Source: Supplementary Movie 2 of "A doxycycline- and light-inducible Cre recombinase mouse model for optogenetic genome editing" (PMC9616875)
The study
The authors build and test DiLiCre, a Cre recombinase whose expression requires doxycycline and whose activation is designed to require 405 nm (violet) light, in cell lines, organoids and mice.

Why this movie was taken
It is a cell-culture test of version DiLiCre1.0, in C26 cells stably expressing DiLiCre1.0 and a Cre reporter, given doxycycline and one local pulse of 405 nm laser light (7.25 mW/mm², 45 s). The black box in the bright-field panel of the first frame marks the photoconverted area. Panels, left to right: bright field; DiLiCre1.0 (green, the unconverted PhoCl fluorophore); mTq2 (cyan, membrane mTurquoise2, the unrecombined reporter); nRFP (red, nuclear RFP, the reporter after Cre recombination); merge of mTq2 and nRFP. Confocal time-lapse on a 2D culture; the clock (hh:mm) runs from 00:40 to 53:10, about 30 min per frame judging from the frame count. Scale bar 100 µm.

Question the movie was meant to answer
After local violet illumination, does the Cre reporter change in these cells, and if so where and when?

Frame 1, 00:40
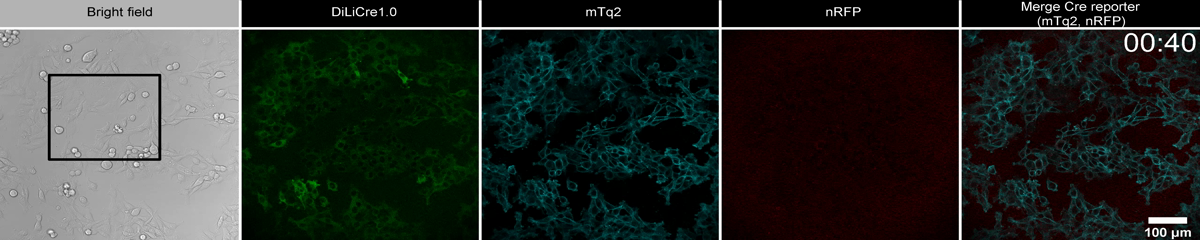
These are C26 mouse colon carcinoma cells carrying a recombinase that should need two permissions to act. Doxycycline allows DiLiCre1.0 to be made; violet light should then activate it. In other work, violet light makes PhoCl break its own backbone; the fragments separate with a half-time of about 500 s and the original fluorescence is lost (PMC6997547). Freed Cre must reach the nucleus and recombine loxP sites, switching the reporter from membrane mTq2 to nuclear RFP. Recombination is permanent and heritable, but its readout lags: RFP must be transcribed, translated, matured and imported, while existing mTq2 fades only through turnover and dilution. The experiment asks whether a 45 s local pulse triggers that switch, and only in exposed cells.

The first step has probably already happened. Cells inside the boxed area carry roughly 40% less DiLiCre1.0 signal than cells just around it, while their mTq2 is about the same, as local PhoCl cleavage would give; selective bleaching by the pulse, or chance differences in expression, could contribute. Elsewhere DiLiCre1.0 is uneven between cells and fills the cytoplasm around dark nuclei, so intact DiLiCre1.0 appears to be kept out of the nucleus, away from DNA.

The reporter is still unrecombined: mTq2 outlines essentially all the cells and no nuclei stand out in nRFP, so dark leak is not detectable yet. Forty minutes is probably too early for visible RFP.

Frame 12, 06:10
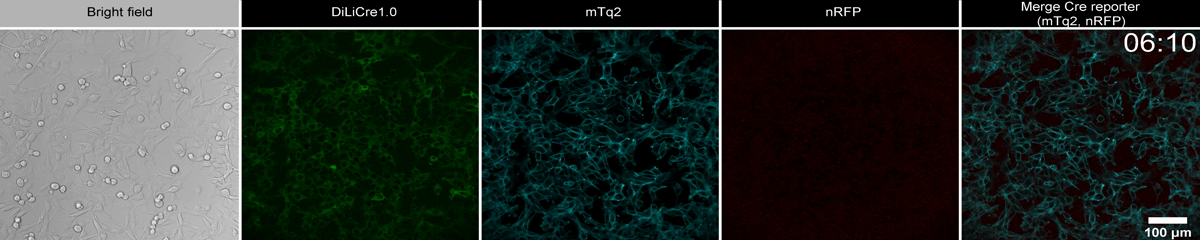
The exposed patch regains DiLiCre1.0 as C26 cells move, erasing the mark left by the pulse. Cells inside the boxed area, roughly 40% dimmer at 00:40, are about 20% dimmer than their surroundings by 01:40 and indistinguishable from about 04:10. Bright, unexposed cells moving in could fill the deficit, and doxycycline-driven synthesis of new DiLiCre1.0 probably helps; the movie cannot apportion the two.

Movement is extensive. The packed islands loosen, and elongated cells migrate into the large gaps, which are mostly broken up by about 03:40, leaving a looser mesh of mTq2-outlined cells. Local neighbourhoods change within an hour or so, so illuminated cells are probably mixing with unexposed ones. Any later nRFP may therefore mark exposed cells or their descendants that have left the original box. The brightest DiLiCre1.0 cells also disperse or dim, by migration, protein turnover or bleaching.

More rounded cells appear late in the interval; some are probably in mitosis, others loosely attached or dying.

No nuclei rise above the nRFP background, and mTq2 persists. Six hours still allows for reporter delay, so PhoCl may have been cleaved without recombination having been shown; dark leak also remains below detection.

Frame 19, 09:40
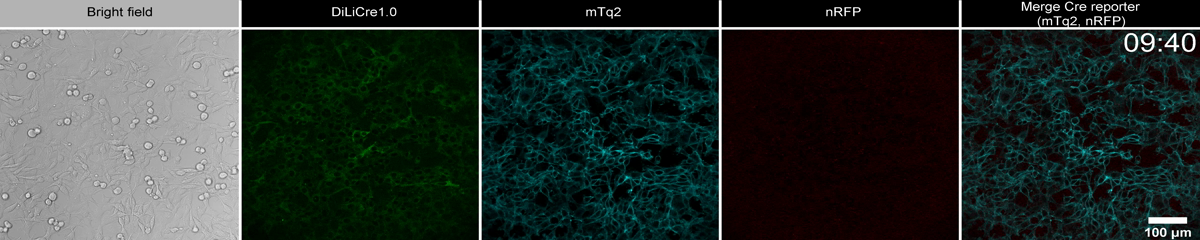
The C26 cells are closing up into a more continuous, finer-meshed layer, still without detectable recombination. Spaces open and close as cells crawl past one another, but open ground shrinks to about a quarter of its extent at 00:40. From about 08:40, more mTq2-outlined cells lie side by side in elongated, parallel bundles, probably because crowded, motile cells align with their neighbours. Spreading could fill these gaps, and division probably adds cells: some rounded cells sit in pairs, although pairing alone does not prove mitosis.

The brightest DiLiCre1.0 strand now coincides with a bright mTq2 bundle beside a remaining gap. That shared pattern suggests that some of DiLiCre1.0's apparent unevenness reflects thin, stacked cell bodies rather than differences in expression alone. It does not place DiLiCre1.0 at the membrane: in well-resolved cells the signal still surrounds dark nuclei as cytoplasm.

No nuclei emerge above nRFP background by 09:40. Cre may be inactive, or it may already have cut in some cells whose RFP is still too scarce to see. Persistent mTq2 cannot decide between these, since existing membrane protein can outlast recombination.

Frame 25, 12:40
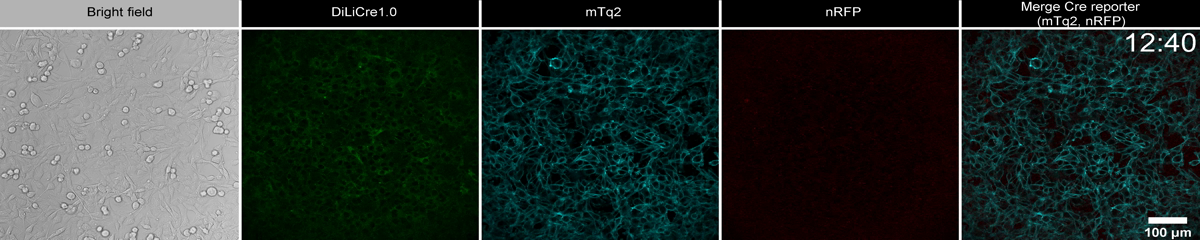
The C26 cells keep packing into a finer, more continuous layer by constantly exchanging neighbours. Gaps seen at 09:40 shift, close and reopen rather than simply filling. The bright mTq2 bundle beside the central gap loosens into a cluster of rounder, separate outlines around 11:10-11:40, then blends into the mesh by 12:40. The matching DiLiCre1.0 strand breaks up over the same period. Since the membrane and cytoplasmic signals disperse together, this local DiLiCre1.0 loss probably reflects cells unstacking rather than PhoCl cleavage.

nRFP stays at background until 12:10. At 12:40 one faint, nearly nucleus-sized nRFP signal stands out roughly 60 µm outside the former exposed area, between it and the nearest edge of the field. It carries no matching bright DiLiCre1.0 signal, unlike the fluorescent granules that show in both channels, so it may be the first recombined cell; a single appearance is not enough to call. If Cre was freed at the pulse, twelve hours should probably allow some RFP to be made, so this timing is plausible. Persisting mTq2 outlines show no obvious population-wide loss of the unrecombined reporter.

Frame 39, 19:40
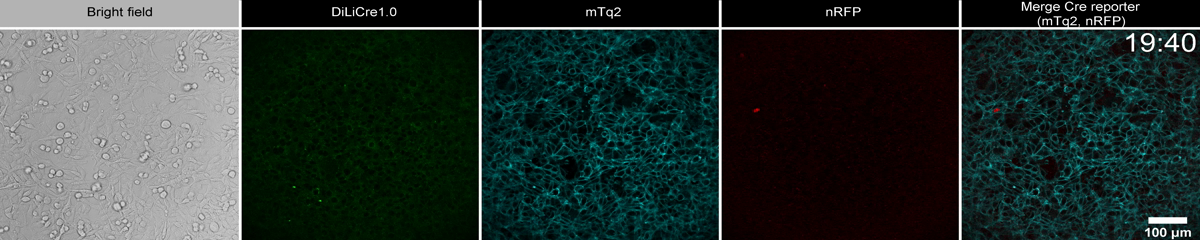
A very few C26 cells now clearly show the recombined reporter. The faint nuclear signal at 12:40 is followed at 13:10 by two nRFP nuclei lying on either side of its position, about 45 µm apart. That pattern suggests one recombined cell divided and its daughters inherited the allele, although mitosis itself is not resolved. Cre has evidently reached the nucleus and cut loxP sites, and both nuclei brighten over the next hours as RFP accumulates. They move among their neighbours, one reaching the near edge of the former exposed area by 14:10. The other drops out at 14:40 and 18:40 but reappears each time, so it probably crosses the focal plane; by 19:40 it is faint while the first stays bright.

Such rarity suggests that little freed Cre completes recombination, but dark leak could also produce isolated positives. The cells first appear just outside the exposed area; at the speeds seen here they could easily have come from it, so position alone cannot prove their origin. mTq2 still outlines nearly all cells, as expected if recombination is rare.

DiLiCre1.0 dims across the whole layer, which argues for bleaching, turnover or reduced expression rather than local PhoCl cleavage. Meanwhile, motile cells close the large gap open at 13:40, and smaller ones open elsewhere.

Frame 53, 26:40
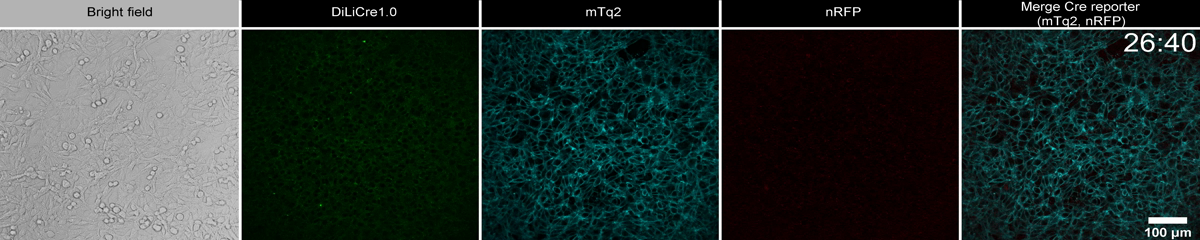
Recombination stays extremely rare and does not spread through the C26 population. The brighter nRFP-positive cell travels about 60 µm toward the field edge, away from the former exposed area, fades at 23:10 and is then gone. Because the recombined allele cannot revert, that cell probably left the field or focal plane, detached or died. The fainter cell is still detectable at 20:10-21:40, disappears, and a nucleus-sized nRFP signal returns close to its last position at 25:10-25:40 before fading again. It is probably the same cell passing through focus, though a newcomer at the edge is possible. By 26:40 only weak specks remain, too faint to call.

A successful pulse should by now probably have given a growing group of positive cells, through RFP accumulation and division. Its absence points to little effective Cre reaching DNA, though slow or weak reporter expression remains possible. The near-complete mTq2 mesh fits this.

DiLiCre1.0 stays dim and uniform. Meanwhile, cells crawl into the large gap seen at 19:40 and close it by 22:10, pack into smaller, rounder outlines, and open a new gap elsewhere.

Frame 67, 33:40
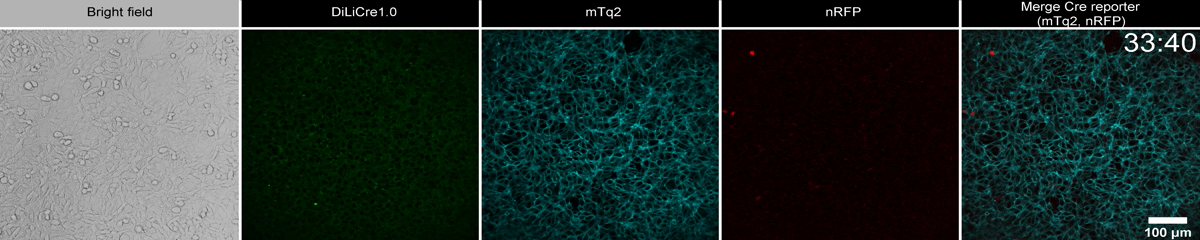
A handful of recombined C26 cells now show clearly, all on the side of the field nearest the former exposed area. Two well-separated nRFP nuclei stand out there at 29:10. The one toward the corner becomes a touching doublet by 29:40 and two adjacent nuclei by 30:10, as division of a cell carrying the recombined allele would produce, although a second nucleus entering focus would look the same. The pair separates, closes up by 33:10 and merges into one bright signal at 33:40. A second pair emerges at the field edge, level with the exposed area, and brightens by 33:40.

Weaker, nucleus-sized nRFP signals also appear elsewhere, including a close pair beyond the exposed area from 28:40 and one within its former position at 32:10-32:40. They lack the bright DiLiCre1.0 counterpart of autofluorescent granules, so some are probably recombined nuclei that are out of focus or express RFP weakly.

Clustering on one side fits a few related cells drifting in and out of view better than a widespread response. It cannot separate light-triggered Cre from dark leak. The mTq2 mesh stays nearly complete and becomes more closely packed, while DiLiCre1.0 stays dim, so most cells still show no sign of recombination.

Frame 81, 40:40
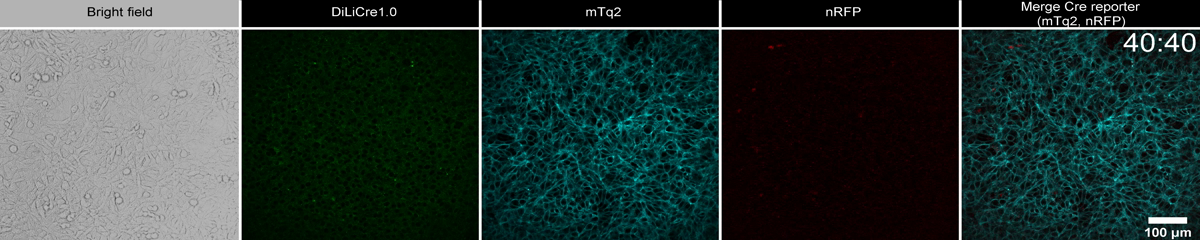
Recombination stays confined to a few C26 cells with no wave of conversion. The single bright nRFP signal at 33:40 is again two neighbouring nuclei by 34:40. They travel inward together and draw closer through 38:10, as related daughters might, but the pair seen earlier had probably just overlapped, so this is not evidence of another division. A third bright nucleus crawls in from the edge by about 50 µm between 34:40 and 38:40, and one or two weaker nuclei follow along the same edge.

The three bright nuclei dim by 39:40-40:10. The allele cannot revert, and a similar fade across separate cells suggests nuclei shifting out of focus in a crowding layer, though bleaching or lower RFP expression is possible. A weak nRFP signal within the former exposed area becomes clearer at 38:10-40:40, beside a dense knot of mTq2-lined cells. It can be followed faintly from 32:10 as it drifts slowly, is nucleus-sized and lacks bright DiLiCre1.0, so a dim or out-of-focus recombined nucleus is likelier than autofluorescent debris.

The remaining gap shrinks as cells pack around it, and the mTq2 mesh stays nearly complete with DiLiCre1.0 dim. Forty hours makes reporter delay an increasingly poor explanation for so few positives; inefficient Cre release or recombination is more likely.

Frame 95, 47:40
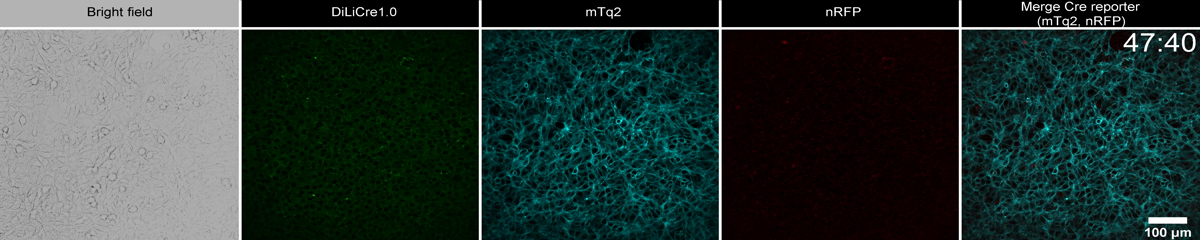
Recombination still does not spread; the few nRFP-positive C26 cells only come in and out of view. The signal that had faded by 40:10 recovers in the same pair: one bright nucleus at 41:40, two separate ones at 43:10, then only the second, which peaks at 43:40 and weakens by 46:40-47:40. This recovery fits motile nuclei crossing the focal plane better than bleaching or lasting loss of RFP expression. A weak nucleus also lingers at the side edge where earlier positives lay.

The weak nRFP signal by the mTq2 knot drifts a further 20-30 µm and dims, never becoming a bright nucleus. Its drift with the cells argues against fixed debris, but it remains weak. A chain of granules that becomes a ring around one cell outline by 47:40 appears in the DiLiCre1.0 and nRFP channels as well as mTq2. It is probably autofluorescent debris or vesicles, not recombination.

The knot loosens as its cells rearrange, leaving a bright rounded cell that could be mitotic or dying. Elsewhere, mTq2 still outlines nearly every cell, so inefficient Cre activation remains likeliest.

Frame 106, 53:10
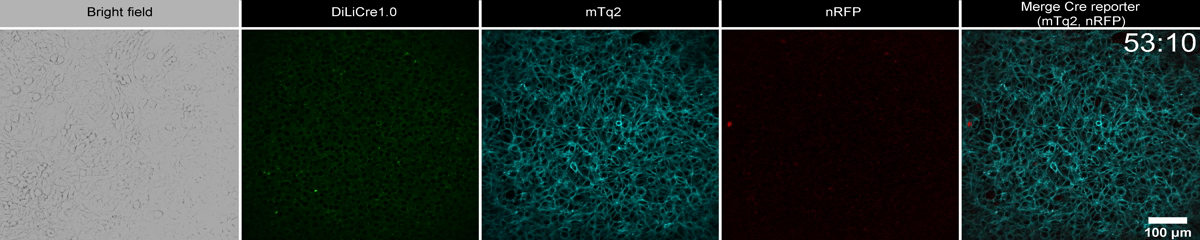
The C26 layer ends the recording almost entirely unrecombined: mTq2 still outlines nearly every cell, and the last bright nRFP nucleus from the earlier pair fades. One bright, nucleus-sized nRFP signal stands out at the side edge at 53:10, along the same stretch where earlier positives came and went. Weak nuclear signals linger there through 49:40 and 51:40, and this one brightens within about an hour, faster than RFP would probably accumulate from new recombination. An already positive cell more likely moved into the field or focus.

The bright rounded mTq2 cell stays ring-shaped and nearly fixed for more than five hours while its neighbours rearrange, making normal mitosis unlikely; it is probably arrested, dying or dead. The weak nRFP signal lies roughly 40 µm away from it and sinks into background after about 49:10, so the two are probably unrelated. The granular ring collapses into a cluster from 48:10 and persists, fitting debris, and the remaining gap narrows.

Over 53 hours, then, a few cells recombine, first clearly around 13:10, without a local patch of conversion. The early DiLiCre1.0 deficit in the exposed area suggests that light did act on the protein, so the weak step probably lies in how much Cre was freed, reached DNA and recombined it. Cell mixing and the lack of an unilluminated C26 comparison leave dark leak possible.

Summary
These C26 cells need doxycycline to make DiLiCre1.0, which is designed to need violet light to become active. Freed Cre should enter the nucleus and permanently switch the reporter from membrane mTq2 to nuclear RFP. At 00:40, mTq2 outlines essentially every cell and no nRFP nuclei are detectable. DiLiCre1.0 fills the cytoplasm around dark nuclei and is roughly 40% dimmer inside the exposed area than around it, while mTq2 is not. That deficit is gone by about 04:10 as cells migrate into the gaps and mix. The cells keep exchanging neighbours and form a dense, nearly continuous layer, and DiLiCre1.0 dims everywhere by 19:40. A faint nRFP signal at 12:40 is followed by two nuclei at 13:10, possibly daughters of one recombined cell. The brighter is seen until 23:10; the other fades by about 21:40, and a nucleus returns near its position at 25:10-25:40. A handful more appear from 29:10, some as close pairs, but fade and recover as cells probably cross the focal plane or field edge. Another bright nucleus appears at the same side edge at 53:10. No local wave of conversion follows, and mTq2 still outlines nearly every cell.

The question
The movie answers partly. The reporter does change, but only in a few cells, first clearly at 13:10, with others at 29:10-39:10, 41:40-45:40 and 53:10. Every clear positive lies on the side of the field nearest the exposed area, and none in the opposite half, but they form no patch where the box was drawn. Weaker nuclear signals, one within the box's position, probably add a few more. The initial DiLiCre1.0 deficit suggests that the pulse cleaved PhoCl locally, so the widespread mTq2 at 53:10 probably means that too little freed Cre completed recombination. The movie does not establish that light caused the rare events: it has no pre-pulse frame or unilluminated C26 control, cells mix within hours, and the positives could be one or two related families. In the same study's HEK293T movies, about ten positives accumulate, mostly near the exposed area, by 60-70 h, whereas unexposed cells show a few specks from the start and one late cluster of weak signals, so leak is low but perhaps not absent there.

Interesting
The exposed area loses DiLiCre1.0 signal at once and regains it within about four hours. Cleavage followed by cell mixing and new synthesis fits, but selective bleaching or chance uneven expression could contribute. Confidence is moderate that the pulse caused the deficit, low on how it refills. Image just before and after the pulse, block synthesis or movement, and blot for cleaved protein.

Recombined nuclei appear in close pairs: two flank the position of a single faint signal at 13:10, and one becomes two between 29:10 and 30:10. Inheritance by daughters is likely, but mitosis is not resolved. Confidence is moderate. Image every few minutes with a sparse DNA label to count independent recombination events.

A rounded, mTq2-bright cell stays nearly fixed for over five hours, to 53:10, while its neighbours rearrange. It could be arrested in mitosis, dying or dead. Confidence is high that it persists, low about its fate. Image DNA with a caspase reporter and a viability dye, comparing gentler illumination.

